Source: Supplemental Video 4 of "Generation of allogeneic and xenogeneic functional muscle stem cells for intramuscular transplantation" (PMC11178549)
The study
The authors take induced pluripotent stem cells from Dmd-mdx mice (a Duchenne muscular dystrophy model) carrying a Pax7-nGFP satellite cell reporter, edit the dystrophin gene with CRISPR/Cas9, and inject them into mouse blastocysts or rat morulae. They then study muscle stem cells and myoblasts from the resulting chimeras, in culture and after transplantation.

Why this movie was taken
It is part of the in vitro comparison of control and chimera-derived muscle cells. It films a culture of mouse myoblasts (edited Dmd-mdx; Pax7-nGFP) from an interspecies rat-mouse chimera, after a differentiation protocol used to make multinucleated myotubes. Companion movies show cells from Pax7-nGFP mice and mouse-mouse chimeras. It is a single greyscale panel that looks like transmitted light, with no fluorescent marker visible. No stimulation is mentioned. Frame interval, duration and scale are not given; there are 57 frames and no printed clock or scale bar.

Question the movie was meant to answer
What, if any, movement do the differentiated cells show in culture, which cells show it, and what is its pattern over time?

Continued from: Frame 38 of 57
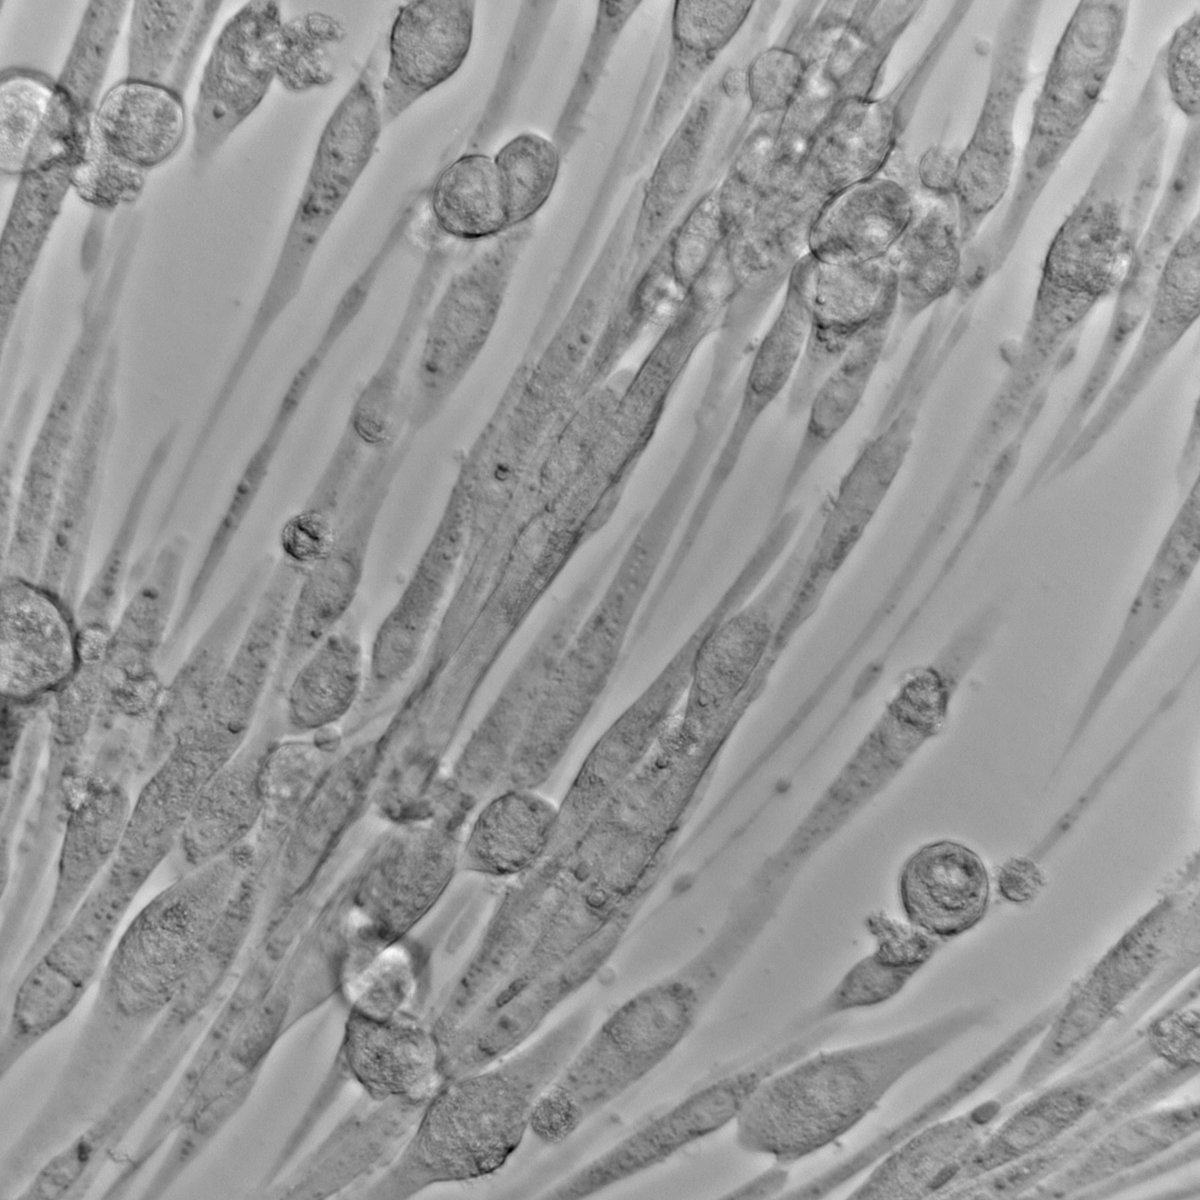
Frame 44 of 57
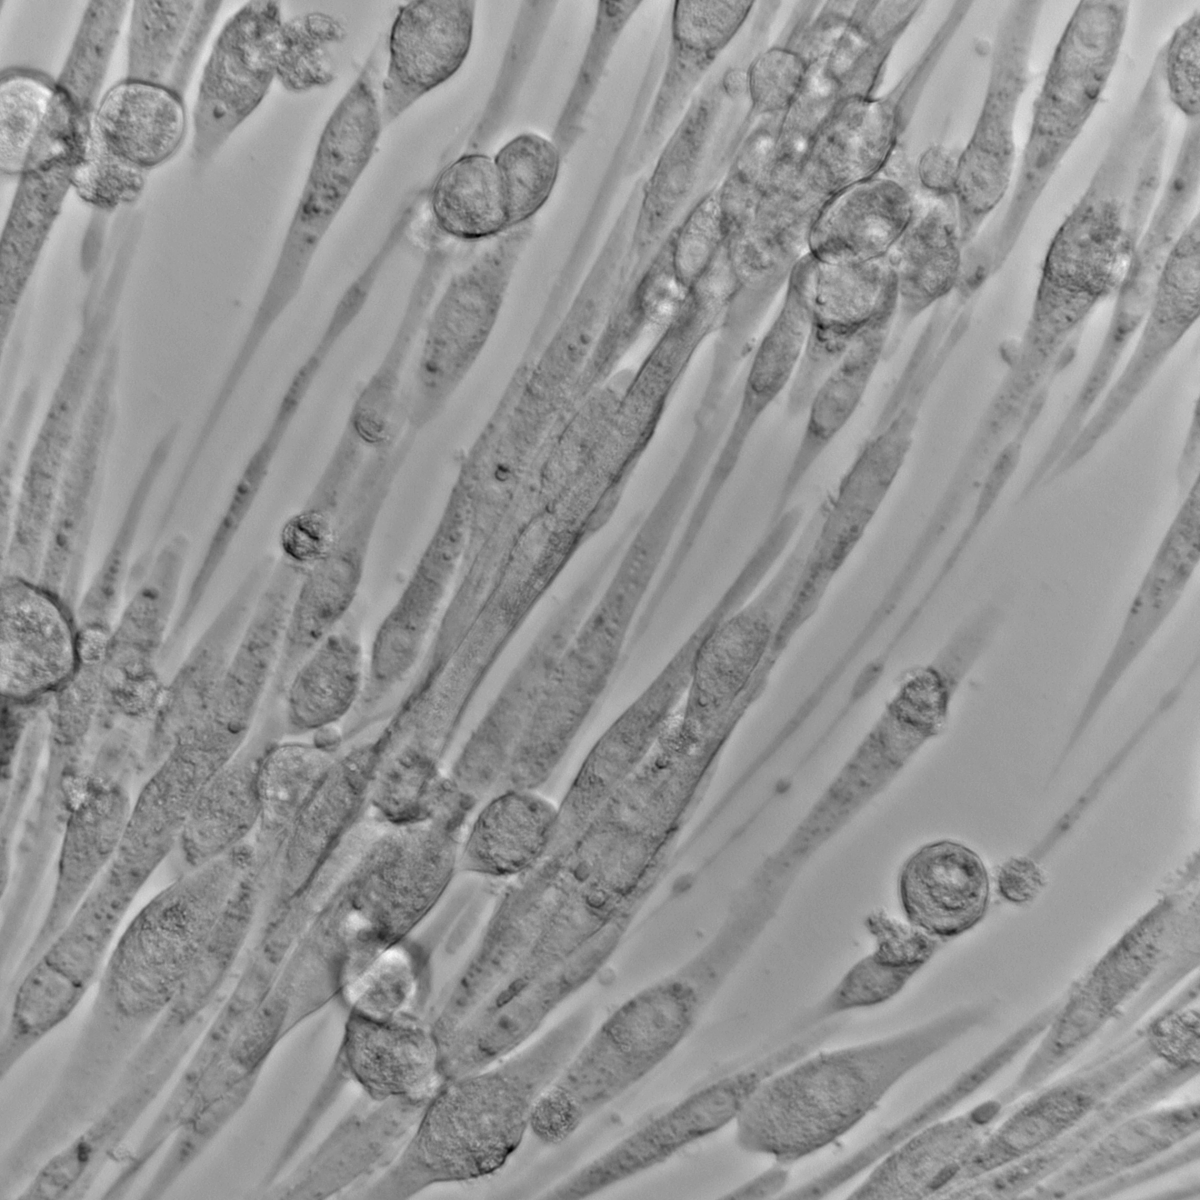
The active myotube ends its long burst with one more twitch and then goes quiet. At frame 39 both ends are apart and the attached material near the lower end is rounded and crisp. At 40 they are strongly drawn together, and from 41 the beating has stopped. The burst that began at frame 15 has therefore given way to a second pause, which supports bursts separated by silence, though brief twitches between frames could be missed.

The quiet tube is not yet fully relaxed. At 41 its lower end still sits about a third of a full stroke inward, and by 44 this has fallen to about a fifth, with the upper end creeping outward as well. Shortening carried over from the burst is thus draining away slowly, as after the first burst but from a larger amount. Slow clearance of residual calcium or viscous recoil of the attachments could explain it, and neither is measured.

This recovery argues against lasting contracture or torn attachments. Spontaneous depolarizations have probably stopped, but a refractory membrane or depleted stores would look the same. Neighbouring myotubes stay still, so none takes over the beating.

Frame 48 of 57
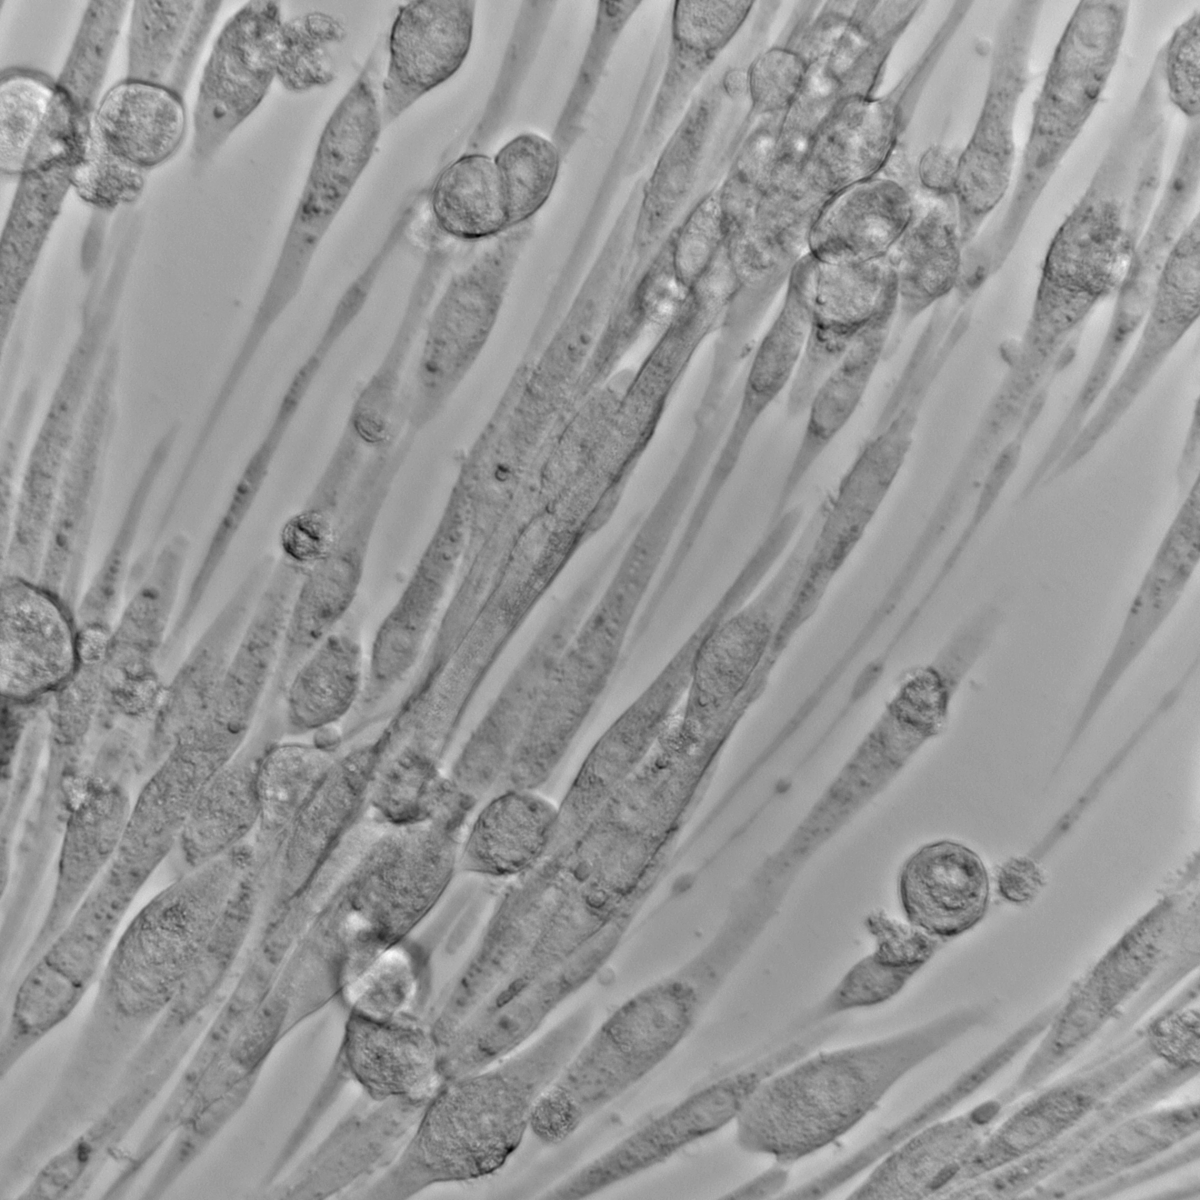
The active myotube stays quiet through the whole interval, extending the pause that began at frame 41, and continues to relax. Its lower end creeps from about a fifth to a tenth of a full stroke inward of rest, while the upper end creeps the other way, each step smaller than the last. The smooth decline makes a hidden twitch unlikely and shows that full relaxation takes far longer than the fast part of each beat. The remaining shortening probably reflects viscous recoil of the tube and its attachments, or the last calcium being pumped away; the frames cannot separate these.

This pause has now lasted almost as long as the first one, from about frame 6 to 14, so long silences seem to be a recurring part of the activity, although two pauses cannot establish a period.

The pale rounded cell beside the lower bundle has also stopped its large excursions and creeps with the tube, which supports passive carriage. Other myotubes and spindle cells remain still, and the quiet does not reveal what stopped the beating.

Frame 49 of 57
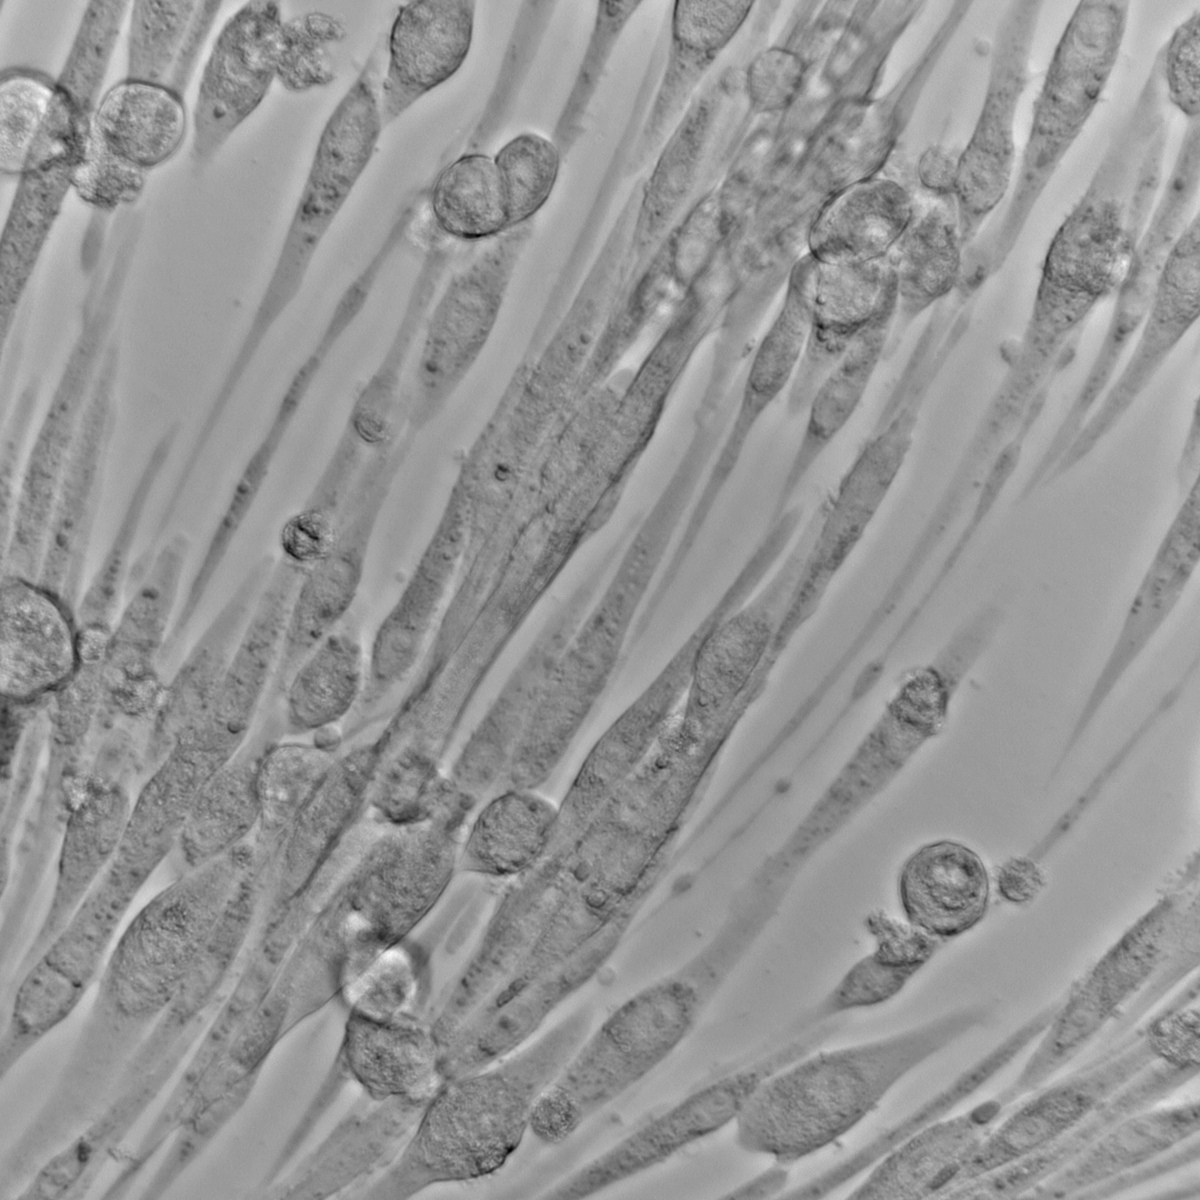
The active myotube is ending its second pause with a new twitch, and the frame seems to catch the first movement from rest. The cells riding on its upper end are streaked along its axis, while the attached material near its lower end is only slightly blurred and still in its resting posture. The large rounded cells on the clump's flank stay sharp, which argues against a focus shift.

The twitch therefore begins in the upper part and probably reaches the lower end later, through spreading excitation or slack being taken up. Frames 15, 17, 30 and 32 caught the same early stage, and frame 37 showed the lower end still travelling after the upper end had nearly finished, so an upper-end lead is now consistent across the movie. A separate tube pulling the upper cells just before the lower one fires would look the same.

Calcium release has probably resumed, though unmeasured. The restart shows that the silence was reversible, as the first was, and neighbouring myotubes remain still.

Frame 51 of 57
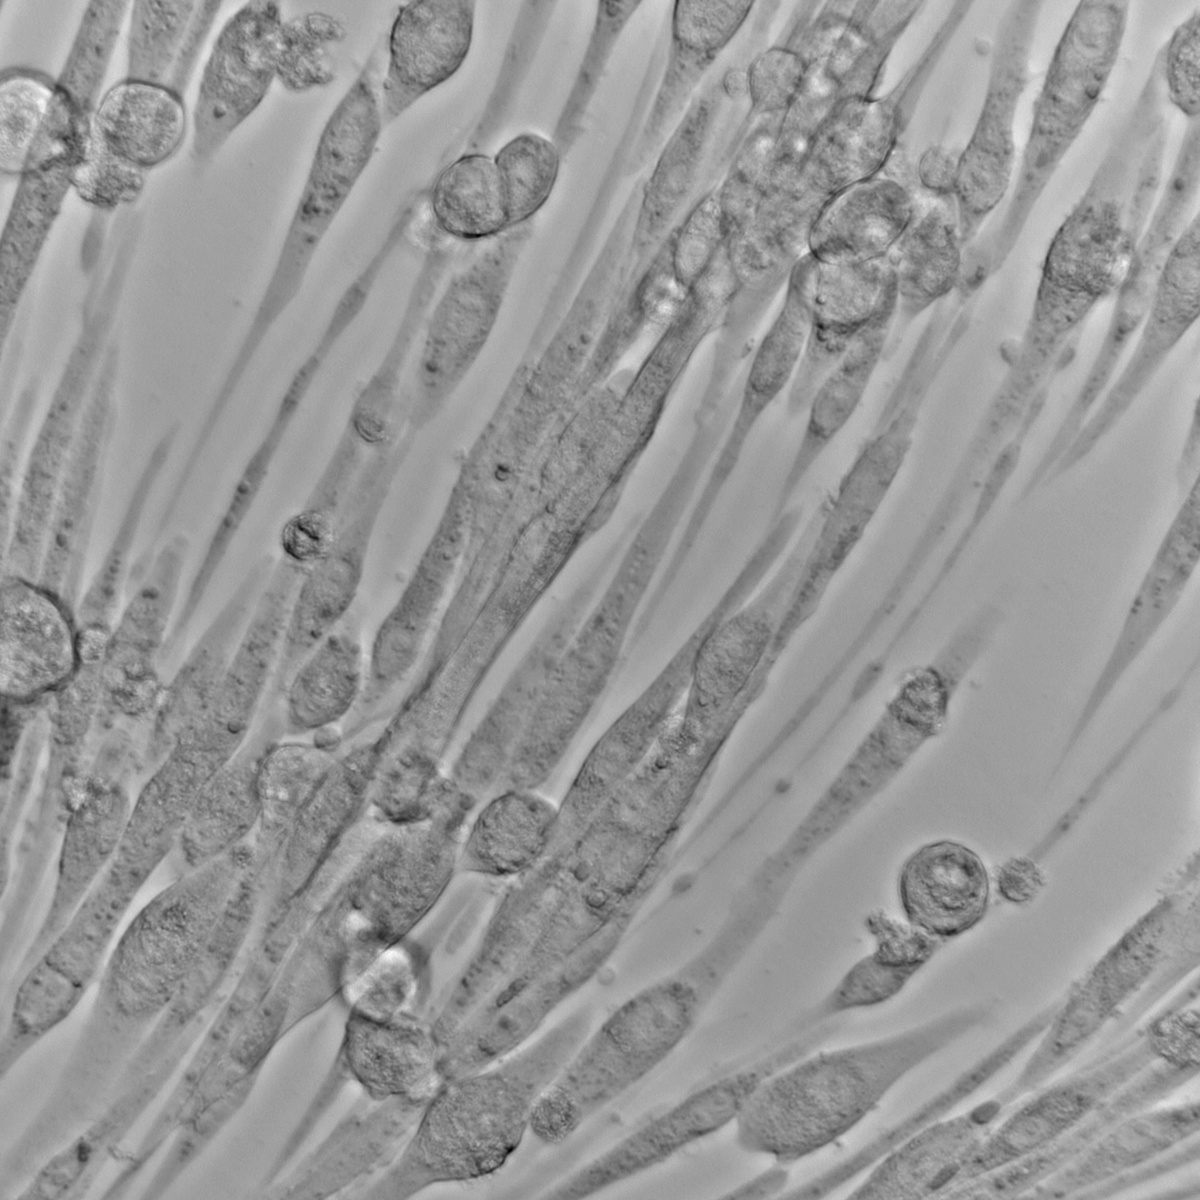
The active myotube carries the twitch that began at frame 49 through to its lower end, then relaxes. At frame 50 the attached material there spreads, smears and moves most of a full stroke up the axis, and the strand running past it is streaked as well. The upper clump, also blurred, is then only partly drawn in, so it is probably already moving back out. By 51 both ends are sharp and the lower material is back in its compact shape, although it has not quite reached the position it held before the twitch.

Movement and recovery at the upper end before the lower support the upper-end lead seen at frame 49. Two closely spaced twitches, or linked tubes firing in turn, could give the same order, and without a frame interval I cannot call it a conduction delay. Calcium reuptake and elastic recoil probably restored length, though neither is measured.

The pale rounded cell beside the lower bundle blurs and recovers with the stroke, as a passive marker should. The broad myotubes alongside stay still, so this restart has not recruited them either.

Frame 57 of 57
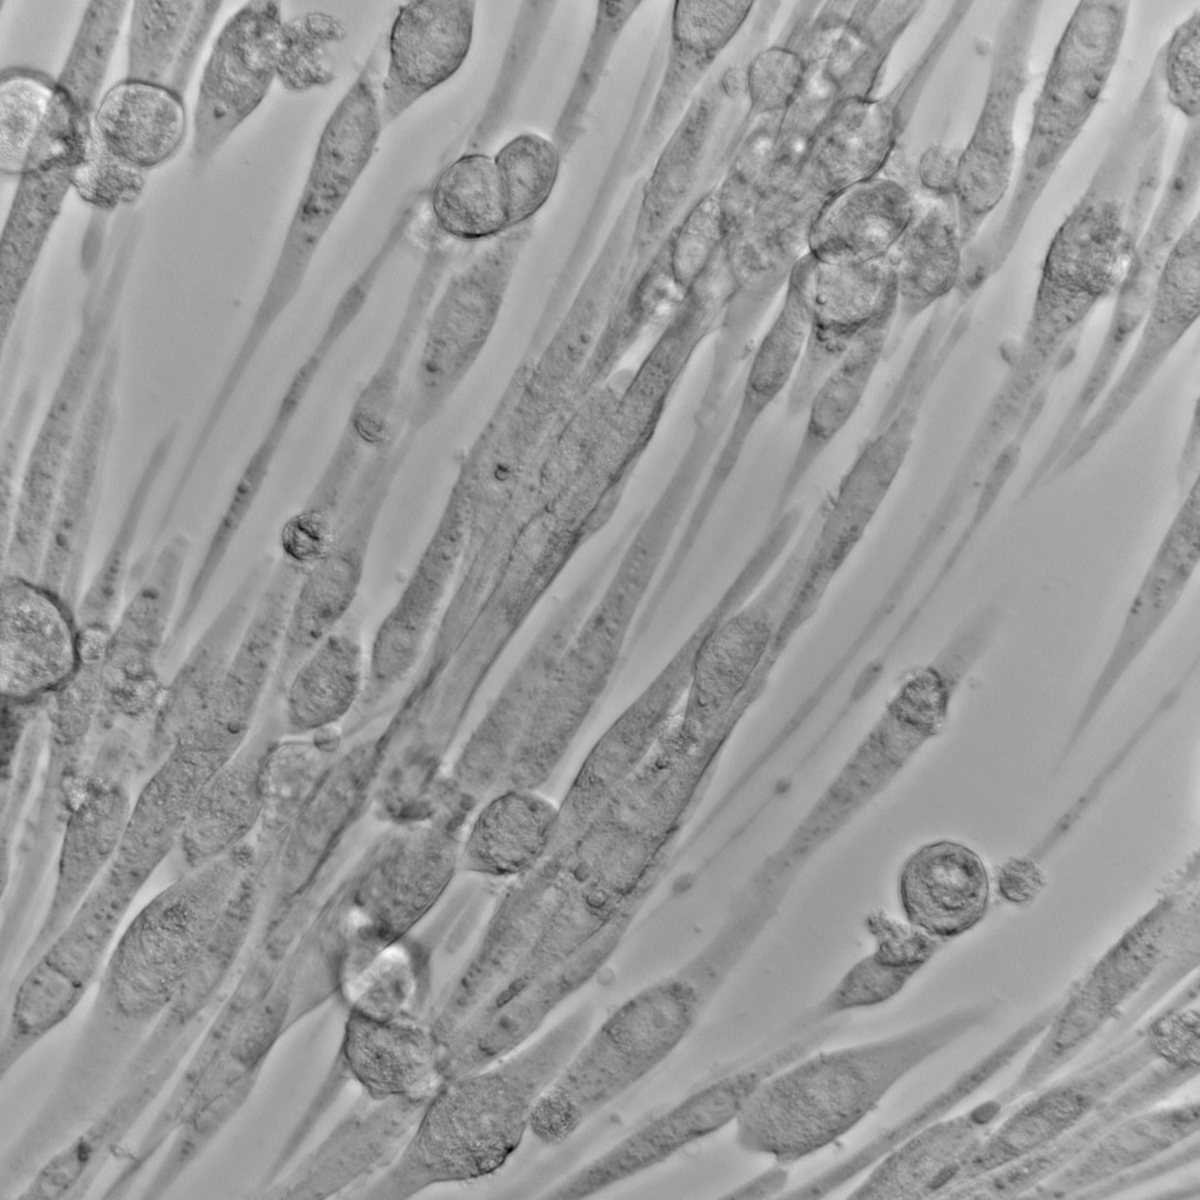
The active myotube has settled into a third burst of twitching, and the movie ends with its lower end still in motion. At 52, 54 and 56 both ends are drawn toward each other, and at 53 and 55 they move apart. At 56 the upper end is well drawn in while the lower end is smeared and only about halfway through its stroke; at 57 the upper clump is nearly back while the lower material, the strand beyond it and the pale rounded cell are still displaced and smeared. The upper end is again ahead in both shortening and relaxation. The stage caught slips earlier every two frames, as in the long burst, which again suggests a regular beat within the burst.

Over the whole movie, one strand of the central bundle twitches in bursts separated by silences, returning each time near the same resting shape, with some shortening that builds up during a burst and drains away in the pause. Its contractile machinery and relaxation therefore work, probably through spontaneous calcium release and reuptake, which are unmeasured. Neighbouring myotubes and spindle cells never visibly join in. The twitching does not itself show restored dystrophin function, and without a frame interval no beat rate can be given.

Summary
Mouse myoblasts from a rat-mouse chimera have formed long, aligned, probably multinucleated myotubes, and one narrow strand on the flank of the central bundle, probably a single myotube, twitches without any stimulus mentioned. Times are frame numbers because no interval is given. The strand is already moving at frames 1-5, rests from about 6 to 14, beats through a long burst from 15 to 40, rests again from 41 to 48, and twitches from 49 to the end. At each twitch its two ends are drawn toward each other, shortening the strand between them by roughly 6%, while its middle barely moves; the ends then recoil. That fits actomyosin shortening followed by relaxation with attachments intact. Relaxation between beats is not quite complete: some shortening builds up during the long burst and drains away slowly in the pause. In other cultured myotubes, depolarization releases calcium from the sarcoplasmic reticulum and reuptake ends the twitch; neither was measured here. Rounded cells lying on or beside the strand are probably carried passively. Neighbouring myotubes, including those in the same bundle, do not shorten, so excitation does not visibly spread.

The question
The differentiated cells do move: one strand contracts spontaneously and repeatedly, in bursts separated by silences. Frames 25 and 26 show the opposite movements of its ends, and frames 6-14 and 41-48 show the pauses. Within a burst the beat looks regular: alternate frames catch a stage of the twitch that slips slowly and in one direction, with no clear reversal. The simplest reading is one beat in slightly more than two frames, but a faster beat sampled sparsely would look the same, so the rate is unknown. The movie cannot say whether edited dystrophin contributes; in human iPSC-derived myotubes cultured without electrical stimulation, dystrophin-deficient and repaired cells contracted to similar extents when tested with pulses [PMC8534131]. One field cannot show how common twitching is. The companion control movie of Pax7-nGFP cells shows several moving sites and one mouse-mouse companion shows one, so the number of active tubes varies between fields.

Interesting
The upper end moves before the lower. Frames 1, 15, 17, 30, 32 and 49 catch the upper end starting while the lower end has hardly shifted, 37 and 56 catch the lower end still travelling when the upper is nearly or well drawn in, and 18, 31, 33, 38, 50 and 57 show the upper end relaxing first. Confidence in the order is fairly high, since first movement after both pauses shows it; the cause could be spreading excitation, slack or linked tubes. Fast calcium imaging with a membrane label would separate them.

Shortening carried over between beats rises during the long burst, to about a quarter of the lower end's stroke by frames 34 and 39, and falls through 41-48. Confidence in the slow recovery is high, but residual calcium and viscous recoil are not separated. Calcium imaging during the pause would test this, and comparison with unedited mdx tubes would show whether dystrophin matters.

The tube's edge below the upper clump is broken into small folds at shortened frames such as 4, 26, 37 and 54 and smooth at relaxed ones such as 29 and 38. The surface membrane may buckle during shortening, which would matter where dystrophin supports it. Confidence is moderate, since focus could contribute. High-speed membrane imaging in unedited mdx, edited and wild-type myotubes, with a dye-entry assay, would test this.

Myotubes lying alongside stay silent through the long burst, despite similar shape. They may be less mature, lack a trigger or be electrically uncoupled. Field stimulation, sarcomere staining and dye transfer would separate these.

